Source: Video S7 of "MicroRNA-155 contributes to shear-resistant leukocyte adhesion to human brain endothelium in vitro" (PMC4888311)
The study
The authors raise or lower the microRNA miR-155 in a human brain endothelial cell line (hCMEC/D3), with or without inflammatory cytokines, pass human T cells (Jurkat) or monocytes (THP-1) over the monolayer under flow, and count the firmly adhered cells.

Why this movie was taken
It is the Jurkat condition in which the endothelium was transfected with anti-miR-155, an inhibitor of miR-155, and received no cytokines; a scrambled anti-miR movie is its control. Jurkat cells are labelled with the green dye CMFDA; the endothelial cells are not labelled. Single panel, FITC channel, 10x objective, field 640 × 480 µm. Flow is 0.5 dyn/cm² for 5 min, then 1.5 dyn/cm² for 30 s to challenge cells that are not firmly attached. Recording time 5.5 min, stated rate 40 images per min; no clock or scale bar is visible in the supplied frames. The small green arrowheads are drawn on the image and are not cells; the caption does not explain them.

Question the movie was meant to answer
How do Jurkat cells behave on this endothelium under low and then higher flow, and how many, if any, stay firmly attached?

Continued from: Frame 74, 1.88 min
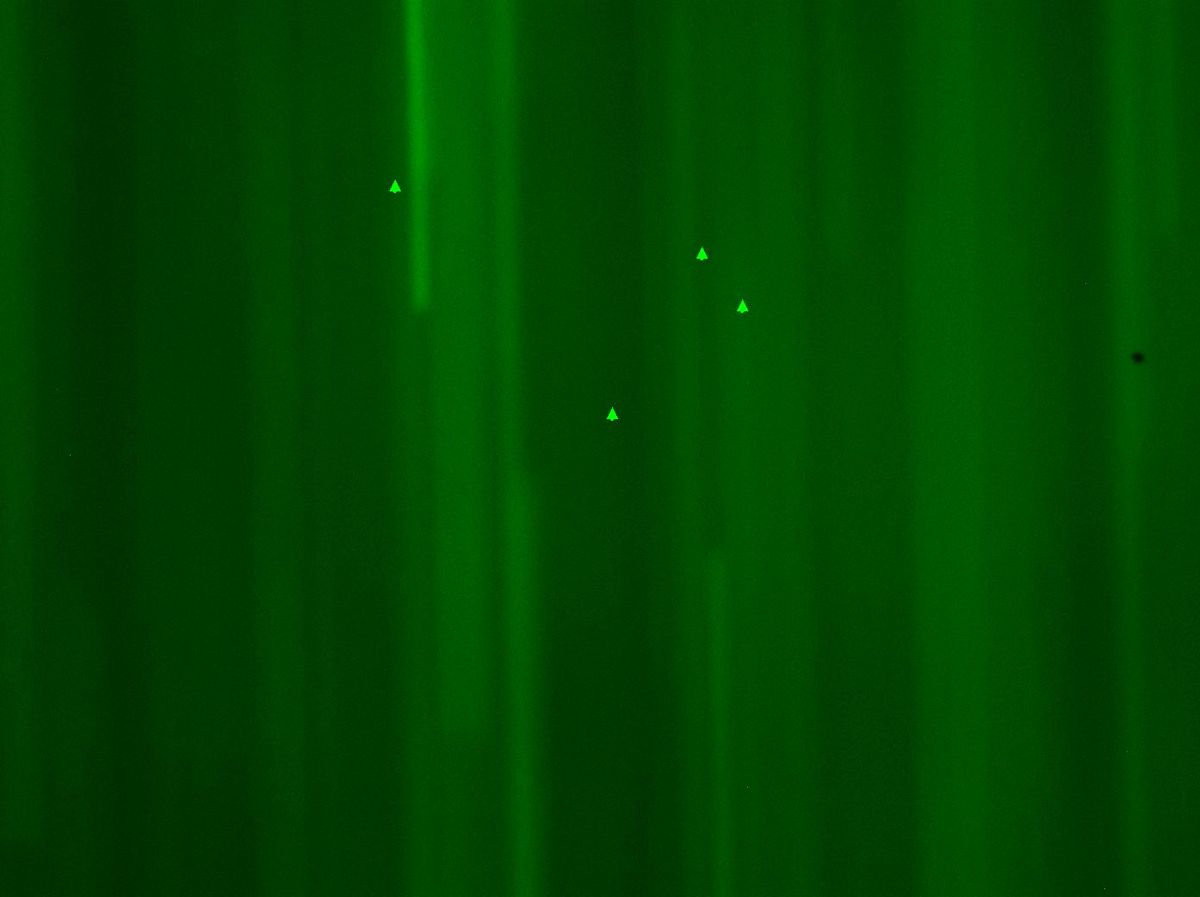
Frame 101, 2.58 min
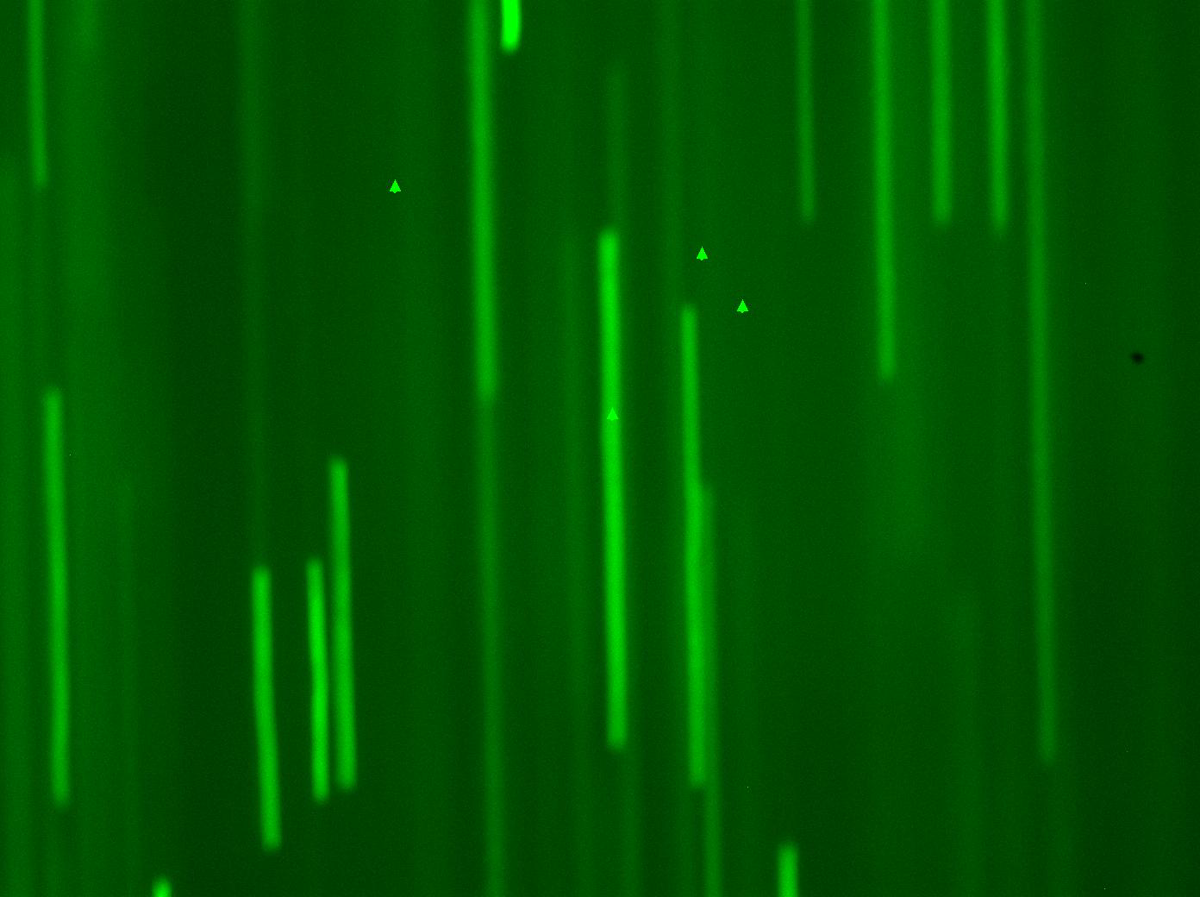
Jurkat cells now travel in numbers just above the endothelium, but none has visibly arrested. The narrow CMFDA tracks rose from about three per image near 1.9 min to nearly ten by 2.2 min, and about a dozen now cross the field, most roughly one cell diameter wide. This supports the descent I inferred at 1.88 min. Refocusing could sharpen the tracks, but it could not shorten them as seen here.

Tracks with both ends in view are mostly about 125 to 280 µm long. If exposure is nearly constant, shorter, brighter tracks mark slower cells, as expected in the slow fluid near the wall. The shortest, near 2.19 and 2.48 min, covered about 105 µm. Cells caught in two successive images reappear about 2.6 track lengths further on, so each exposure lasts roughly 0.6 s and even these cells move at about 170 µm/s. That is near the speed expected of a free cell just above the wall and well above typical stable rolling, though brief tethers could be hidden.

One track crosses an arrowhead without stopping there. This miR-155-inhibited, unstimulated endothelium is now probably being tested, and near-surface cells still pass without visible capture.

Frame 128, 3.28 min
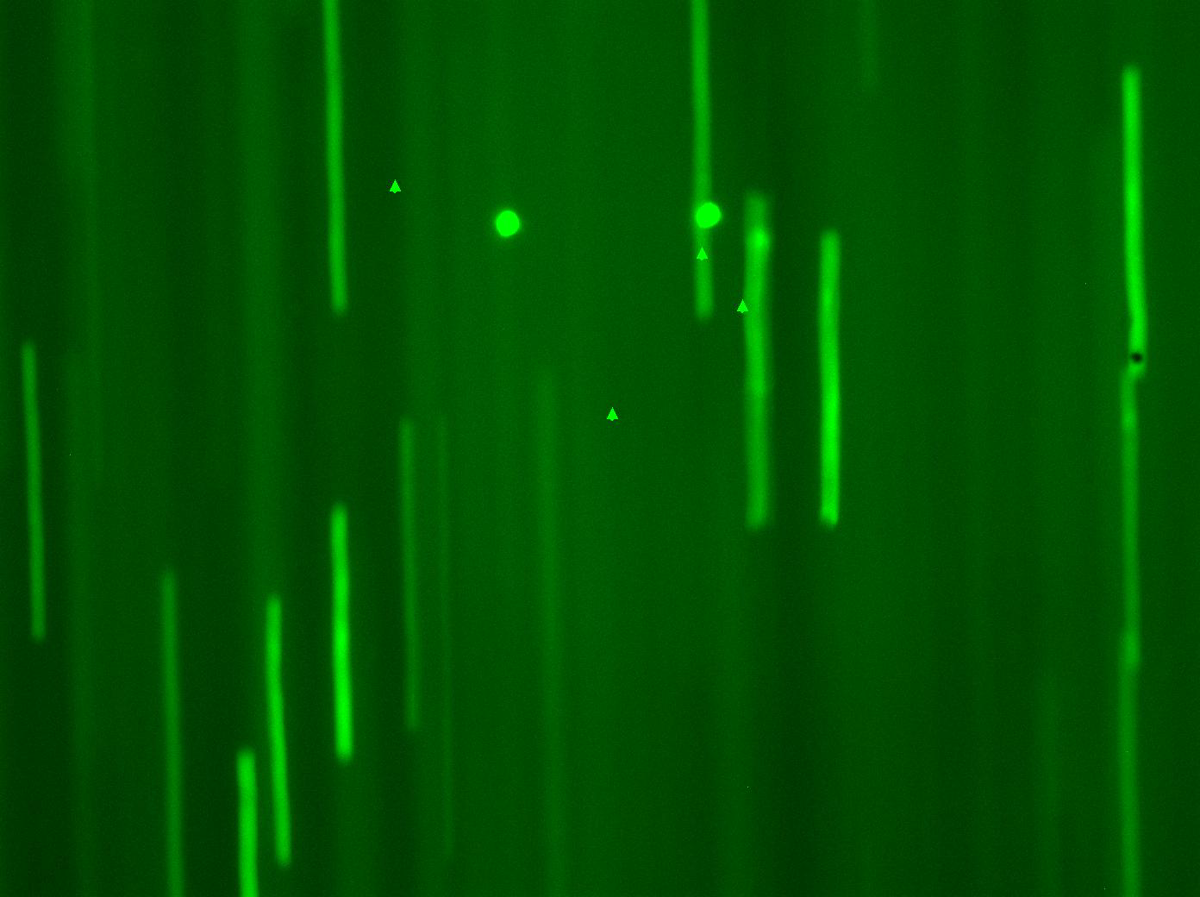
The unstimulated endothelium has now captured a Jurkat cell. Between 2.77 and 2.79 min one cell stops and then holds its place to within about 2 µm for nearly 30 s, with no visible rolling, while near-wall neighbours still travel 100 µm or more per exposure. A second compact cell stopped at 3.20 min, about 100 µm to the side of the first, and has since crept roughly 8 µm downstream, as if its bonds were giving way and being replaced; whether it is arrested or pausing is not yet known.

Such an abrupt stop probably means enough integrin bonds formed at once, perhaps VLA-4 or LFA-1 on basal VCAM-1 or ICAM-1. In other work, hCMEC/D3 cells carry enough constitutive ICAM-1 to support leukocyte adhesion under flow [PMC4409718]. So miR-155 inhibition without cytokines does not abolish capture, but two among many passing cells makes it rare. Both cells remain round, without visible spreading.

One passing track carries a brighter spot, possibly a brief tether or an overlap. The held cell sits just beyond an arrowhead's tip, so the marks may indicate cells that adhere, contrary to my earlier dismissal. The 1.5 dyn/cm² challenge must still test firmness.

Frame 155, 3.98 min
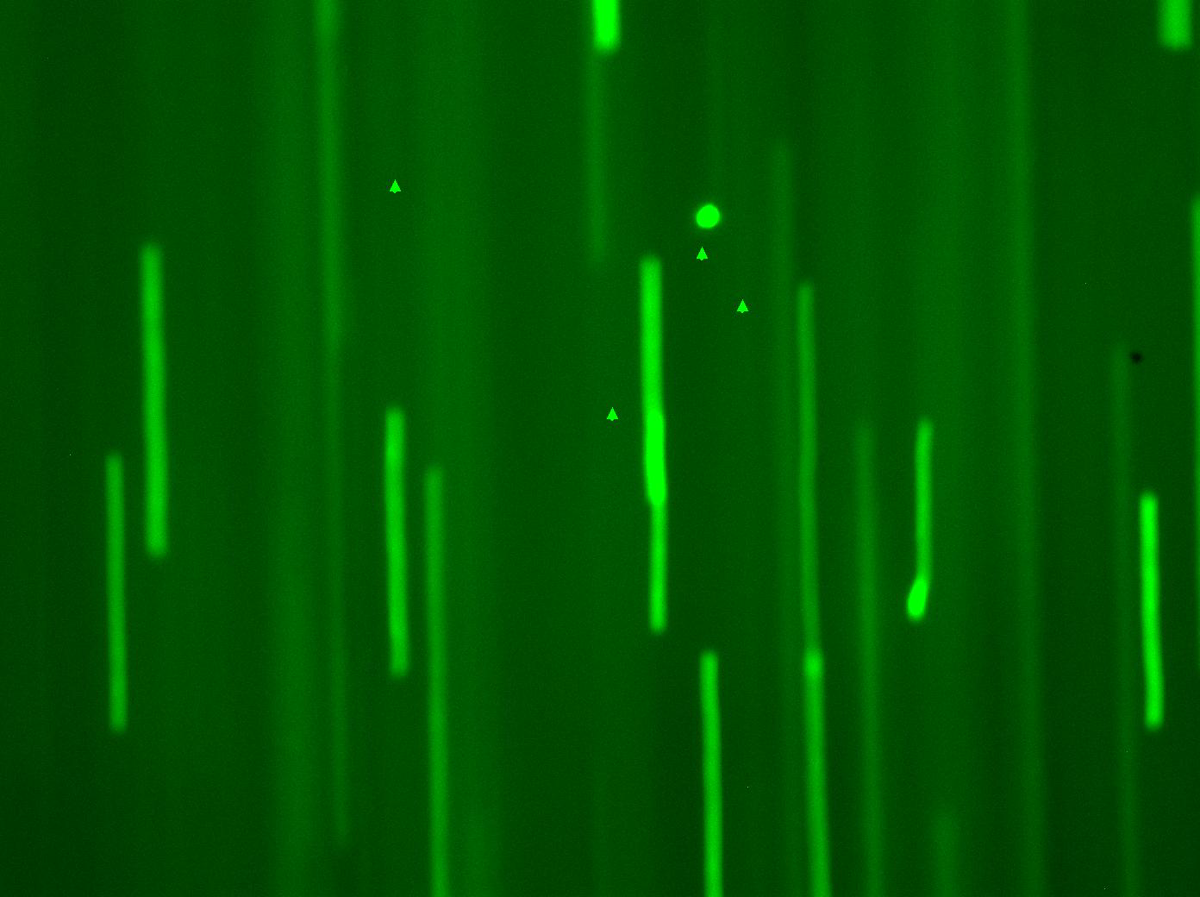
The endothelium still holds one Jurkat cell, while its contacts with others prove short-lived. The captured cell has kept its place to within about a micrometre for over a minute in total, as near-wall neighbours sweep past. That is firm arrest at 0.5 dyn/cm², probably by integrin bonds that share the load or re-form as others break. It remains compact, with no clear spreading or crawling.

The second compact cell crept about 15 µm downstream, then tore loose at 3.36 min and was gone in the next image, after about 9 s: a pause, not a second lasting capture, as I had allowed by counting two. Two more cells stopped even more briefly. One paused at 3.59 min and was leaving by 3.61 min; another slowed beside the captured cell at 3.67 min, sat almost still at 3.69 min and had left by 3.72 min. Another track near 3.74 min is kinked and locally brighter, and one now has a bright, swollen, slightly sideways end, as if each slowed or briefly tethered.

Cells therefore do test this miR-155-inhibited surface, but few bonds mature, probably because ligands are sparse without cytokines. The other three arrowheads still mark no held cell.

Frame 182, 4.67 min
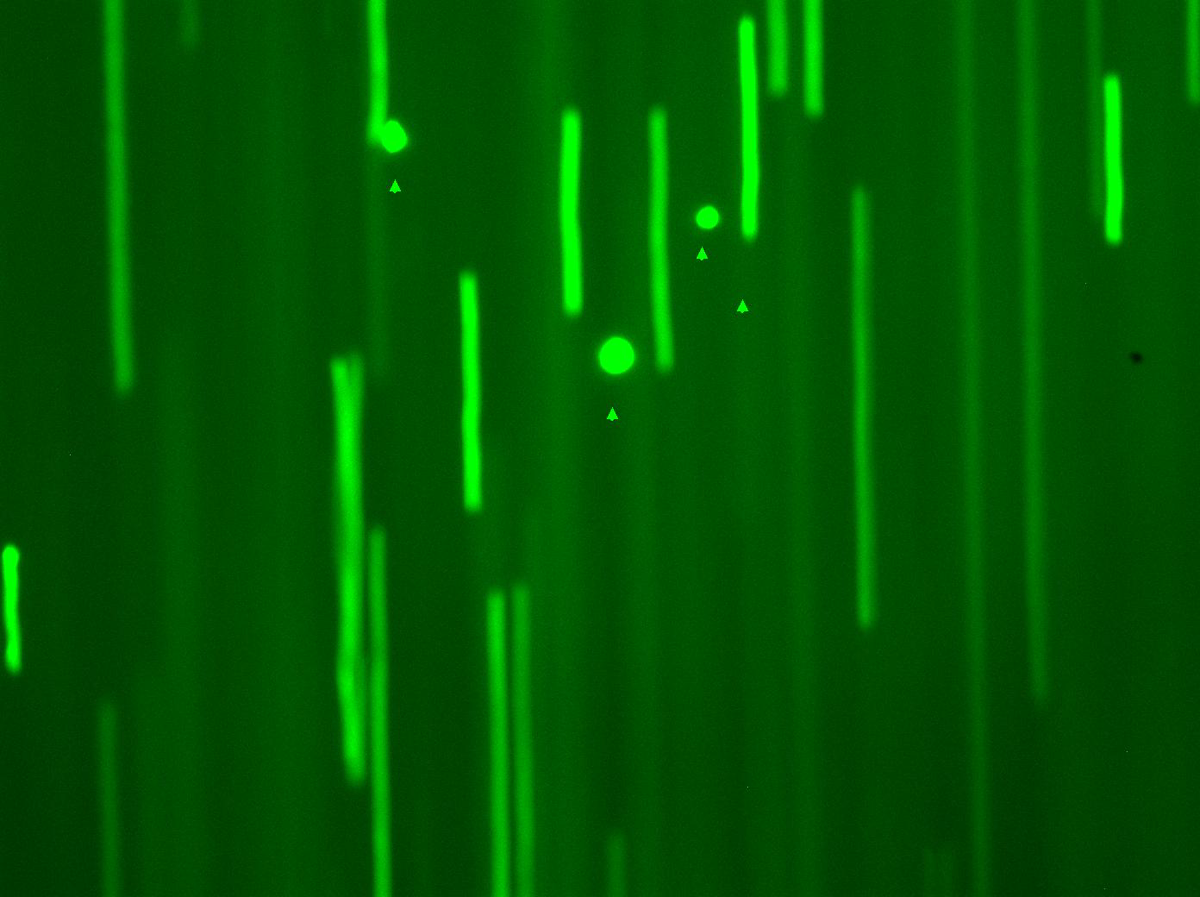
The endothelium has captured two more Jurkat cells and now holds three against 0.5 dyn/cm². The second stopped between 3.98 and 4.01 min and has held for about 40 s; the third stopped between 4.41 and 4.44 min and has held for about 14 s. The first has now stayed nearly two minutes. The second slid about 3 µm downstream in its first 1.5 s and has since crept about 4 µm more, and the third has crept about 3 to 4 µm, far less than rolling, probably as bonds stretch or re-form. Another cell paused near 4.29 min and was carried on by the next image.

"Few bonds mature" at 3.98 min was too pessimistic: with miR-155 inhibited and no cytokines, basal ligands can still support arrest, though most near-wall cells pass by. The number of near-wall tracks has stayed at about 15 per image since about 2.9 min, so captures are accumulating from a steady supply because held cells stay, without needing growing delivery or a change in the endothelium.

The second cell appears about 19 µm wide against 12 µm for the first; glare may exaggerate this, but a truly larger cell would feel more drag. The third is pear-shaped, perhaps from deformation. Three of four arrowheads now point to held cells, so they probably mark adherent ones. The higher-shear challenge remains.

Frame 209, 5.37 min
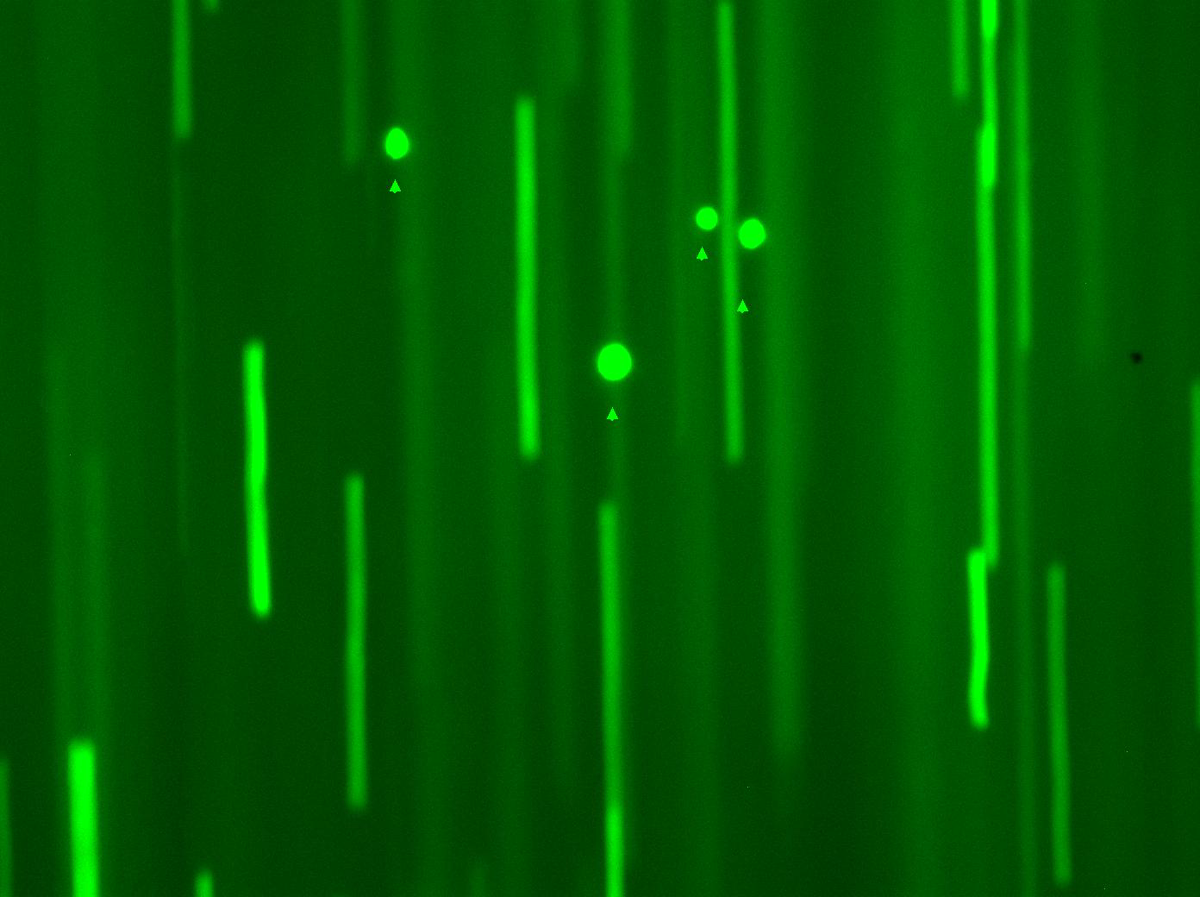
The endothelium keeps all three captured Jurkat cells, now for roughly 2.6, 1.4 and 1 min, and has probably begun to hold a fourth. The first cell moved less than about 1 µm; the other two crept about 3.5 µm downstream, as if adhesive bonds were stretching or being replaced without release. The third changed from pear-shaped to oval, which suggests deformation under load, not spreading. Other contacts failed: one cell slowed against the second held cell at 4.70 min, and another stopped at 4.75 min, and each was gone by the next image.

The fourth cell stopped near the last arrowhead between 5.35 and 5.37 min. With under 2 s of holding, it could still be pausing.

By the protocol, shear rose threefold at 5 min. At 5.01 and 5.04 min many tracks are beaded together, consistent with stuttering flow, and all three cells held through it. Afterwards the tracks are no longer than before, about 145 µm against 155 µm, and the background glow is unchanged, so exposure was probably not shortened. Near-wall cells are therefore still travelling at the low-shear speed, and the higher shear has not visibly reached this field. Thus miR-155 inhibition still permits sparse adhesion without cytokines at 0.5 dyn/cm²; its resistance to the challenge is not yet shown.

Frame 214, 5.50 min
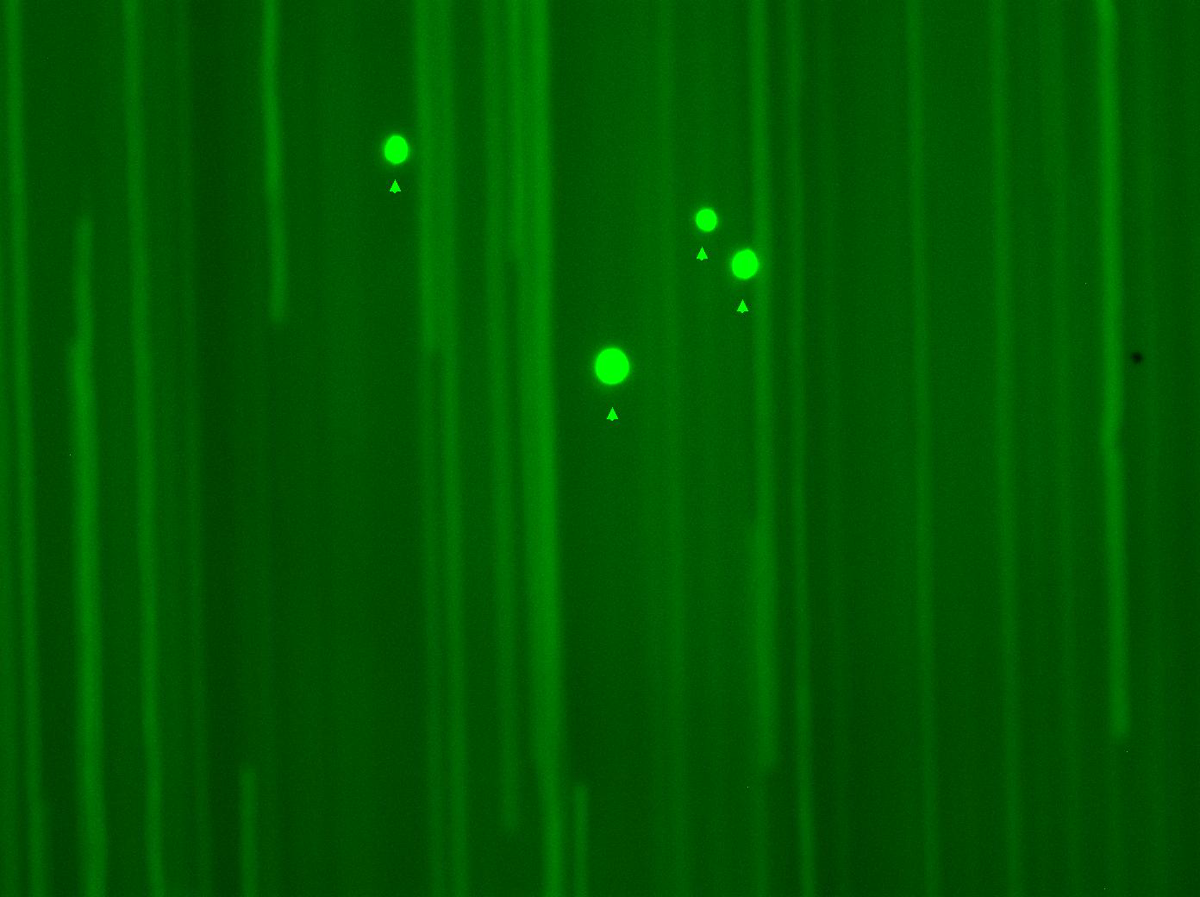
The endothelium ends the recording with four Jurkat cells, all in place as shear probably rises. The fourth slid about 11 µm downstream in the first 1.5 s, then only about 3 µm over the next 4 to 5 s, as if bonds were multiplying until they nearly stopped it.

Passing cells became beaded together from about 5.40 to 5.45 min, even out of focus. That synchrony points to stuttering flow, not separate tethers. At 5.47 min tracks were close to their usual length. Only in the last image do many sharp tracks span most or all of the field and look dimmer, as expected if each cell moves faster. In that same 1.5 s every held cell shifted downstream, the first by about 0.9 µm and the others by about 1.7, 1.9 and 2.5 µm, against at most about 0.5 µm in the step before. A sudden joint shift, larger in some cells than others, suggests greater drag stretching cells and bonds, although a small stage movement could add to it.

The visible challenge therefore probably lasts one image, and all four cells yielded without letting go. All four arrowheads now accompany held cells. With miR-155 inhibited and no cytokines, capture is sparse but real; its firmness is only briefly tested, and one field cannot show a miR-155 effect.

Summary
Jurkat T cells must sink to the endothelium, touch it and form adhesive bonds quickly enough to resist flow. In general, lymphocyte LFA-1 and VLA-4 gripping ICAM-1 and VCAM-1 do this; none of these molecules is visible here. The three compact cells at 0.00 min vanish by 0.03 min with everything else, probably across a break in the recording, so they are not evidence of release. One cell then lets go at 0.08 min, and the field stays almost empty until labelled cells arrive from about 0.88 min. Their signal climbs steadily as broad CMFDA bands, cells probably passing well above the monolayer. Narrow near-wall tracks appear from about 1.3 to 1.5 min, reach about ten per image by 2.2 min, and level off near 15 by about 2.9 min. The first lasting arrest comes at 2.77–2.79 min, followed by others at 3.98–4.01, 4.41–4.44 and 5.35–5.37 min. Several other cells stopped for about 1 to 9 s and left, and most near-wall cells passed. Captures accumulated under a fairly steady supply because held cells stayed, so basal ligands on the unstimulated endothelium are probably enough for occasional arrest.

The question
The movie answers this partly. At 0.5 dyn/cm², most Jurkat cells pass at well over 100 µm/s, a few pause, and a small number stop abruptly and hold. Four are attached at 5.50 min, one beside each arrowhead. Three had held for about a minute or longer and are firmly adhered at low flow; the fourth, held for under 10 s, is provisional. The frames from 2.79 to 5.50 min show this. The 1.5 dyn/cm² challenge is barely shown: tracks keep their low-shear length until 5.47 min, and only the last image has longer, dimmer tracks, together with a 1 to 2.5 µm downstream shift of all four cells. They survived that, but for one image. The scrambled anti-miR movie also ends with four marked, held cells, so these two single fields show no clear effect of miR-155 inhibition, and are too few to exclude one.

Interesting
First, lasting arrest began only after narrow near-wall tracks became numerous, so surface delivery may limit the count as much as endothelial adhesiveness does. The scrambled control shows the same order. I am confident of the order, less of the cause. Counting arrests per near-wall cell, with controlled cell density, would test it.

Second, arrested cells differed in grip: the first moved less than about 1 µm per interval, others crept a few micrometres, and the fourth slid about 11 µm before slowing. One cell crept about 15 µm before tearing loose. This could reflect bond number, cell deformation, or greater drag on larger cells. The motion is clear, the cause speculative. Faster imaging with LFA-1 or VLA-4 blocking, and cell size measured, would help.

Third, all four cells lie within roughly 190 × 120 µm, and two are about 30 µm apart. This could mark a ligand-rich patch, or held cells aiding later captures, but with four cells chance is quite plausible. Mapping arrests over many fields and staining ICAM-1 and VCAM-1 afterwards would separate these.

